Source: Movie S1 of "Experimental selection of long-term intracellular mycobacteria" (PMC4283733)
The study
The authors keep RAW 264.7 mouse macrophages infected with Mycobacterium bovis BCG in continuous culture, splitting and re-plating the cells for at least 2 years. They ask how infection and host cells coexist, and study the bacteria recovered.

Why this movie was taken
It is part of the live imaging of small groups of infected cells in the long-term culture, where most cells are uninfected. Green is GFP made constitutively by the bacteria; grey appears to be transmitted light showing the macrophages. One panel, a single confocal focal plane (63x objective). Time 0 is 24 h after seeding; the printed clock runs from 00:00:00 to 38:52:30 h. The caption gives one image every 3.45 min (probably 3 min 45 s), but about half the file's frames seem to be repeats, so distinct images may be about 7.5 min apart. The scale bar has no printed length; the matching figure says 10 µm, which looks short for these cells, so treat it as unsure.

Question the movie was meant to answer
Over about 39 h, what happens to a group of infected macrophages, and do the number of cells containing bacteria and the green area change?

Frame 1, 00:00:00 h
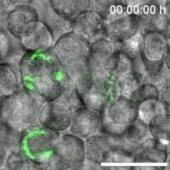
RAW 264.7 macrophages here carry live *M. bovis* BCG, a slow-growing bacillus that they take up by phagocytosis. In other work, BCG stalls phagosome maturation, so its vacuole fuses poorly with lysosomes; lacking the ESX-1 secretion system, it does not rupture the vacuole and mostly stays inside it (PMC3271072). The host line typically divides in well under a day, whereas BCG needs roughly a day, so 39 h could span two or more host divisions but fewer than two bacterial ones. Infection should therefore be diluted unless bacteria are shared between daughters, grow, or pass to neighbours when a host dies. The movie tests which of these happens. Constitutive GFP reports bacterial mass in this focal plane, but not viability directly, since the protein is stable.

At the start, the macrophages are rounded and densely packed, and most lack visible bacteria. About three appear infected, two of them heavily. One holds three separate peripheral clusters, suggesting several vacuole groups. Another, lower in the group, has a continuous crescent curving around a bacteria-free region, probably the nucleus, which would push the vacuoles aside. The third signal is a much dimmer, granular band near the centre, whose load and host are hard to judge among overlapping cells. The heavily infected cells keep clear outlines, so heavy load has not visibly destroyed them.

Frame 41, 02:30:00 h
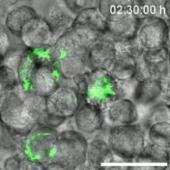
The centrally placed macrophage, whose host was hard to assign at first, now stands out as a contracted cell packed with BCG. Its margin turns rough and knobbly by about 01:15, and the dim bacterial band then gathers into a compact, bright mass by 02:30. BCG could grow only slightly in this time, so the brightening probably reflects vacuoles crowding together and entering the focal plane as the host rounds up. The knobbly edge suggests blebbing and early death, but ruffling or pre-division rounding could look similar; neither lysis nor bacterial release is visible.

In the other two hosts, bacteria-filled vacuoles shift around the probable nucleus: the three clusters spread into a broken ring, while the lower crescent thins and splits. Motor-driven vacuole transport and cell turning could both contribute. Small GFP patches also appear outside these hosts, one transiently between the upper and central cells and a later one over the large neighbour. They may mark another infected cell crossing focus; transfer is not shown.

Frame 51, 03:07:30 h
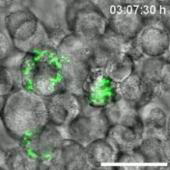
The central macrophage now looks more like a dying cell than one rounding up to divide. It has stayed contracted and rough for nearly two hours without splitting, whereas an infected macrophage in another movie of this study rounds up smoothly and splits within about an hour. By 03:00 bubble-like protrusions stand out along its upper side, consistent with blebbing as the cortex detaches from the membrane. Its BCG stay in one compact mass, so any membrane damage has not visibly scattered them.

The whole field changes appearance in one step between 02:45 and 02:52, as after a refocus or a pause in imaging, so the start of blebbing cannot be timed within it. The upper host's GFP doubles in the same step and fills in the ring on the side facing the large neighbour, which is therefore not bacterial growth. The GFP patch over that neighbour joins this side by 03:00, then leaves only faint granules beyond it. It may have been vacuoles in an overlapping extension of this host rather than a second infected cell; bacterial transfer remains possible but unproven.

The lower host's crescent loses its upper arc after the step, dims by half at 03:00, then partly recovers within minutes. A focal change, cell turning or moving vacuoles explain this better than killing and regrowth.

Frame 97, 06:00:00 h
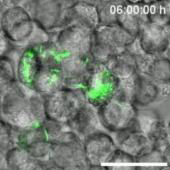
BCG now appears in the space between the upper and central hosts. From about 04:45, GFP granules and a thin streak lie against the central macrophage's side, and small spots come and go above it, one of them present at 06:00. These bacteria could be escaping a leaky dying host, taken up by the large neighbour, or carried in a thin process of either infected cell; one focal plane cannot decide. The central cell keeps its dense bacterial mass and has not divided, and its blebs become less obvious after 04:30. It has not burst, so death remains likely rather than proven.

The upper host's bacteria separate into a far-side crescent and an arm reaching over the large neighbour. That arm persists from 04:00, which fits vacuoles in a stable extension, though bacteria inside the neighbour would look similar.

The lower host's crescent fades by 04:30, while signal appears on its opposite side from 04:15 and again from 05:00. Vacuole movement or cell turning explains this better than bacterial loss.

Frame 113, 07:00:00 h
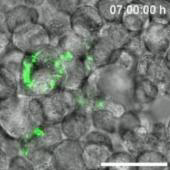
The central macrophage now appears to die by lysis. Until 06:30 it keeps its rough body and compact BCG mass. By 06:45 the mass has loosened into separate granules, and by 07:00 a large, smooth, pale balloon occupies its site with only two dim GFP spots beside it. Such ballooning fits water entering through a leaky membrane, probably secondary necrosis after the earlier blebbing, though a pyroptosis-like death could look the same. This strengthens the case for death over mitosis. Bacterial killing is unlikely to erase stable GFP in 15-30 min; the bacilli more likely scattered or left the focal plane, so the lost green area is not evidence of clearance.

GFP granules already lay along the large neighbour's side before the collapse and reached further up it by 06:45, so lysis did not put them all there. Uptake by neighbours remains unproven.

The upper host stays intact around its bacterial ring. The lower host regains an arc by 06:15, which later separates into two clumps.

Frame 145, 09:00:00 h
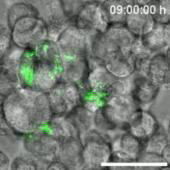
The BCG from the lysed central macrophage were probably not destroyed. Its pale balloon persists until 08:45, with small vesicle-like bodies at its lower edge, then collapses within about 15 min, and by 09:00 intact cells occupy most of its site. GFP is absent or faint at its lower edge until 08:00, then brightens from about 08:07 into a dense granular cluster by 09:00, most steeply as the balloon collapses. An hour is too short for BCG to grow that much, so surviving clumps more likely gathered or returned to the focal plane as the corpse collapsed. Neighbours may be engulfing bacteria with the debris, but no membrane clearly encloses the cluster.

The upper host remains intact around its ring. The arm over its large neighbour now looks less like an extension of this host: from 07:45 a boundary separates the two signals, and at 09:00 the patch lies within the neighbour's outline. That favours a second infected cell, although overlap remains possible and its bacteria's origin is unknown.

The lower host's two clumps shift only slightly. No infected cell visibly divides.

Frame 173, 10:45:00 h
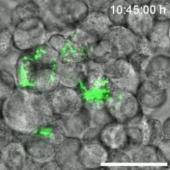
The large neighbour now looks like a genuinely infected macrophage rather than part of the upper host. From 09:15 its BCG spread as granules through its upper part and along its far side, then gather by 10:15 into a granular cluster in an irregular cell body. A rounded body without visible bacteria lies just below. An infected macrophage crawling over an uninfected one could produce this, as could an unequal division leaving most bacteria in one daughter, but no mitotic figure or cleavage furrow is visible.

At the lysis site, the BCG mass becomes larger and denser, still too quickly for growth, so clumping, settling into focus or collection by phagocytes is more likely. By 10:30-10:45 faint granules appear over the adjoining rounded macrophage, a possible first sign of uptake, though bacteria lying on its surface would look similar.

The upper host keeps its ring. The lower host's smaller clump disappears, leaving one compact group, probably through movement or focus.

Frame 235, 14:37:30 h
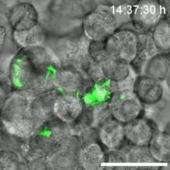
The upper infected neighbour abruptly drops out of view, the second infected macrophage to lose its in-plane signal. Its granular BCG persist until 14:00, thin to a scattered line of granules at 14:15, and are gone by 14:30, leaving a pale, granular area with little clear cell outline. The host may have lysed, as the central cell did, or been displaced as surrounding macrophages shifted. No blebbing or balloon clearly belongs to it, so death is only a possibility, and so rapid a loss of stable GFP is not evidence of killing.

BCG remain with the macrophage beside the lysis site for nearly four hours, at 13:15 as a distinct streak within its outline. This strengthens the case for uptake, though surface attachment remains possible. Other granules extend from the debris mass between cells on the opposite side, while the main mass stays compact and shows no clear growth.

The upper host survives undivided. Its near-side vacuoles gather into a clump, and its top arc disappears by 14:37, perhaps through the same change in focus or position. The lower host's cluster persists.

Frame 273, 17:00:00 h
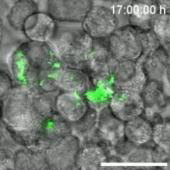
BCG is probably spreading to more macrophages around the lysis site. The rounded cell on the side of the debris mass facing the lower host shows only faint GFP within its outline at 15:30, then a distinct clump by 16:15, while the mass extends a tip toward it. By 17:00 the tip has withdrawn and the cell's granules lie along its near edge. Phagocytosis of released bacilli fits this sequence, but bacteria draped over the cell would look similar. Faint granules also appear over the macrophage above it from about 16:15.

The main mass may itself be inside a phagocyte: from 15:30 a smooth, cup-like cell margin underlies it, anchored by a thin stalk resembling a retraction fibre. It shows no clear growth.

Faint granules return in the upper neighbour's pale area at 15:30 and 17:00, so its BCG were not wholly lost; displacement or focus explains part of the disappearance. The upper host survives undivided, its near-side clump dispersing into granules; the lower host's cluster persists.

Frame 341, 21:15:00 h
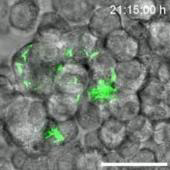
BCG is persisting in several macrophages, with two signals now better placed inside cells. In the macrophage just above the rounded cell beside the lysis site, an arc appears near the middle of its outline by 18:30, and granules remain there at 21:15. In the rounded cell, a spot lies well inside at 19:07, but later signal is mostly at its edge. Both favour phagocytosis over bacteria merely touching the rim, though overlap is possible. Granules over the macrophage on the far side of the debris fade after 18:30, weakening the case for lasting uptake there.

Clear clusters reappear in the upper neighbour's area from 18:45, so their earlier loss was probably displacement or focus, not killing. The lower host's cluster spreads about 1.6-fold in area and roughly doubles in signal over four hours, faster than BCG can multiply; vacuoles probably spread out or entered the focal plane. Conversely, the upper host's thick crescent breaks into smaller clumps after 19:45, without visible lysis. The debris mass stays compact, but its cup-like margin and stalk are lost, so enclosure remains unproven. Neither original host visibly divides.

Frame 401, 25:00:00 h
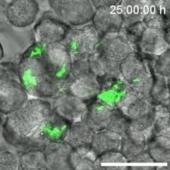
BCG persists in every part of this group, and its appearances and disappearances look mostly like movement through the focal plane. The upper host dims by 23:07 and partly recovers, then its signal nearly triples between 24:45 and 25:00. The whole field changes in one step from 24:52 to 25:00, as after a refocus or a pause in imaging, so its three strong clumps are not a bacterial event. The lower host's cluster shrinks to two small groups by 23:45 and regains most of its signal by 24:45. Neither killing nor bacterial growth is this fast and reversible. The upper neighbour's clumps vanish at 23:45 and return from 24:00, while a blurred glow nearby suggests bacteria just out of focus.

The case for phagocytosis strengthens in the macrophage above the rounded cell: from 23:45 to 24:22 a compact clump sits mid-cell, bordered all round by cytoplasm, then fades by 24:52. In the rounded cell itself, a bright streak lies within the outline from 24:22 to 24:52. Granules also reappear over the macrophage on the far side of the debris from 24:30.

The debris mass keeps its tall arm until 24:52, and its in-plane signal creeps up by about 15%, which slow growth or settling could both give. The arm and about a quarter of the signal vanish in the step, so that loss need not be biological. Cells are harder to match after it. No infected cell visibly divides or bursts.

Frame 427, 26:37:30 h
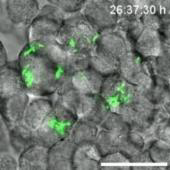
BCG shows in the pale cell between the upper host and the debris mass, which is probably the macrophage above the rounded cell, seen again after the whole-field change. A streak lies across its upper part at 25:15, a faint ring of granules sits mid-cell at 25:45 with cytoplasm all round, and weak granules remain at 26:37. Vacuoles shifting within an already infected cell fit this better than a new infection, though the match between cells is uncertain and bacteria lying on top would look similar. A small spot also lies between this cell and the upper host at 25:30-25:45, but passage from that host is not shown.

The debris mass stays compact until 25:45, then opens into separate granules by 26:37, now within what looks like a rounded cell outline. This revives the idea that a phagocyte holds it; the loosening could be vacuole dispersal or a change in focal plane, not growth.

On the far side of the debris, granules lie within the macrophage there at 25:15-25:45, then fade. In the cell above it, a GFP spot moves from mid-cell to the outer edge, ending near its top, so this may be another infected macrophage. The upper host keeps its three clumps, and the lower cluster stays together. No infected cell visibly divides or lyses.

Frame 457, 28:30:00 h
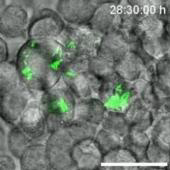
The lower infected macrophage is migrating and carrying its BCG with it. Its bacterial cluster moves about two thirds of a cell diameter toward the upper host, mostly between 26:37 and 27:30, and by 28:30 lies within a rounded outline just beneath that cell. Cluster and host body shift together, which favours crawling or displacement by neighbours over vacuole transport within a stationary cell. It also separates this host from the large pale cell, easing the earlier doubt about its identity. A hazy glow beside the sharp cluster suggests more bacteria out of focus.

The debris-site mass repacks by 27:00 and is dense at 28:30, so its loosening was reversible. Growth cannot explain this speed; a phagocyte gathering its vacuoles could, as could a focus change.

The upper host stays intact as its near-side clump stretches into a streak, then compacts. GFP persists at the pale cell's edge facing it, outside the upper host's margin, but transfer is not shown. Signal fades in the cell above the far-side macrophage and on one side of the upper neighbour, probably through focus. No infected cell visibly divides or lyses.

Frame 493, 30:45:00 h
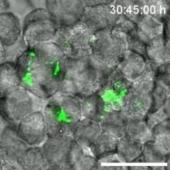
BCG stays in the infected macrophages and is now better placed inside the cell on the far side of the debris mass. Faint granules there from 28:52 become a distinct spot at 30:00, then a loose group within its granular cytoplasm at 30:22, fading but still mid-cell at 30:45. This strengthens the case for uptake, though bacteria lying above or below the cell remain possible. The debris mass loosens along its lower edge without clear growth, and weak signal recurs in the rounded cell facing the lower host.

From 29:45 to 30:15 the upper host, its neighbour and the pale cell all lose signal together, the upper host by more than half, and most of the upper host's signal returns by 30:22. The lower host's cluster and the debris mass do not dim, so a focal shift of the whole field must be too small to affect them. Otherwise the upper part of the group has moved up or down together. Either fits better than killing.

In the lower host, the bacterial cluster moves to the side away from the upper host by 28:52 and stays there, leaving a clear region that may be the nucleus. Vacuole transport or cell turning could do this. The pale cell's edge spot dwindles. No infected cell visibly divides or lyses.

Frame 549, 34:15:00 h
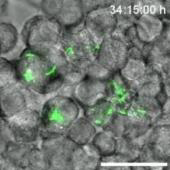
BCG is passing from the debris-site mass into the rounded macrophage beside the lower host, the clearest spread so far. The mass sends a tip over that cell by 31:30 and granules follow along its edge. By 33:00 a clump has separated from the mass, and by 33:45 several clumps sit within the cell's outline, remaining there at 34:15 as the main mass falls to about half of its signal at 31:00. This redistribution, too fast for growth, fits phagocytosis of bacilli released by the lysed host. If a phagocyte already held the mass, handover between living cells is also possible, as is overlap. Rod-like signal also extends to the macrophage on the far side, supporting uptake there.

The lower host keeps its compact cluster beside a clear, probably nuclear, region. The upper host falls to about a third of its signal by 32:07 and recovers by 32:52; its neighbour's BCG fade and return over the same hour. Paired loss and recovery again fit focus or shared movement of these two cells, not killing. Smaller rounded bodies now occupy much of the pale cell's site; division or rearrangement could explain them, but no furrow is visible. No infected cell visibly lyses.

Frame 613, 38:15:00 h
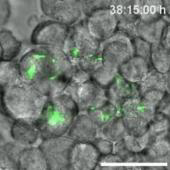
BCG now appear shared among several living macrophages around the lysis site instead of concentrated in one debris mass. That mass loses about half its remaining signal by 35:30, persists as one or two small clumps until about 38:07, and by 38:15 is faint granules within a rounded, granular cell outline. This strengthens the idea that a phagocyte holds it and is dispersing its vacuoles, though focus could account for some of the dimming. Bacteria also remain in the rounded cell beside the lower host, and in the far-side macrophage scattered granules give way to a clump well inside its outline.

The upper host, its neighbour and the lower host all keep their BCG. The upper host's signal swings about fourfold, low at 35:52 and high at 37:22, which is too fast for growth or killing, while the lower host's stays steady. Bacteria-containing cells have thus probably risen from about three to six, without growth in total GFP area, so redistribution explains the spread better than multiplication. Neither surviving original host visibly divided in 38 h, perhaps because heavy infection slows division. A large, apparently uninfected macrophage beside them enlarges and rounds up, possibly before division, but does not split.

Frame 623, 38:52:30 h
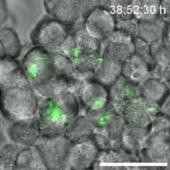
BCG ends the movie spread among more macrophages, and the cell above the rounded neighbour of the lower host now shows its load again. A faint glow at that cell's lower edge at 38:30 becomes a clear patch within its outline by 38:52, too fast for growth; vacuoles or the cell itself moving into focus fit better, though an overlapping neighbour is possible. In the far-side macrophage, granules cross the cell body at 38:22 and 38:45, then dim to one streak near its edge. That breadth supports many intracellular vacuoles, and their fading looks like focus rather than killing.

The upper host loses its near-side signal as its outline narrows, while the lower host keeps its cluster. The large uninfected macrophage shrinks without splitting, weakening the idea that it was about to divide.

Counting this cell, my estimate rises to about seven infected macrophages from about three, without clear net growth in GFP area. Release by one lysing host followed by uptake remains the likeliest cause, though bacteria initially out of focus may inflate the increase.

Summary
RAW 264.7 macrophages carry BCG in long-lived intracellular vacuoles, according to other work. Here, infection persists through host survival and apparent transfer after a host dies. At 00:00 about three densely packed macrophages carry bacteria, two of them heavily. The central one contracts and roughens from 01:15, blebs around 03:00, then balloons and apparently lyses between 06:45 and 07:00. Its BCG vanish from the plane, then gather into a dense mass at the site from about 08:07 to 10:45, back to the pre-lysis signal and too quickly for growth. Granules appear over one adjoining macrophage from 10:30 and others from about 16:00, and clumps separate into one between 33:00 and 33:45. The mass, probably held by a phagocyte by then, shrinks from about 31:00 and is mostly dispersed by 35:30.

The upper and lower hosts survive without visible division while their bacterial clusters rearrange, and the lower host migrates with its load by 28:30. The upper neighbour also carries BCG from about 09:00. Its signal, like others, repeatedly fades and returns through focus or movement, and the whole field changes abruptly at 02:45-02:52 and 24:52-25:00, so these losses and gains do not show killing or growth.

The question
The movie answers this partly. One infected macrophage apparently dies, two original hosts persist, and cells appearing to contain bacteria rise from about three (00:00) to about seven (38:52), with one further far-side cell showing only intermittent granules. The lysis (06:45-07:00), the mass at its site (17:00, 28:30) and clumps within a neighbour's outline (33:45-34:15) support release followed by uptake. The count is uncertain, because some cells may have been infected but out of focus at the start, and outlines overlap.

GFP area rises by about half in six hours, returns to its starting value after lysis, peaks near 13 h about 60% above the start, and ends within a few per cent of it. The debris mass brightens by about a third between 10:45 and 24:45, slowly enough for growth, but settling into focus would look the same. One focal plane cannot show whether total bacterial mass changed.

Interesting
1. Neither surviving original host visibly divides in 39 h, although the line typically divides in under a day. Heavy BCG load may slow the cell cycle, but infection does not forbid division: in another movie of this study an infected macrophage divides and both daughters receive bacteria. Confidence is low to moderate, with two cells and no matched count of uninfected divisions. Test: track both populations with a FUCCI cell-cycle reporter.

2. The released BCG stay as a compact mass for about a day, then spread among neighbours. Clumping may delay uptake, or one phagocyte may take the mass and later share it. With virulent *M. tuberculosis*, macrophages that take up dead infected cells soon die themselves (PMC5319838); here no recipient visibly lyses. I am fairly sure of the persistence, unsure of the mechanism. Test: 3D imaging with a membrane dye and differently labelled recipient macrophages, adding a viability reporter.

3. The central host dies while similarly loaded hosts survive, so visible load alone may not set fate, although with *M. tuberculosis* larger internalized aggregates kill more often (PMC5319838). Confidence is low, with one death and loads seen in one plane. Test: measure load in 3D with propidium iodide and caspase reporters, then test caspase inhibitors.

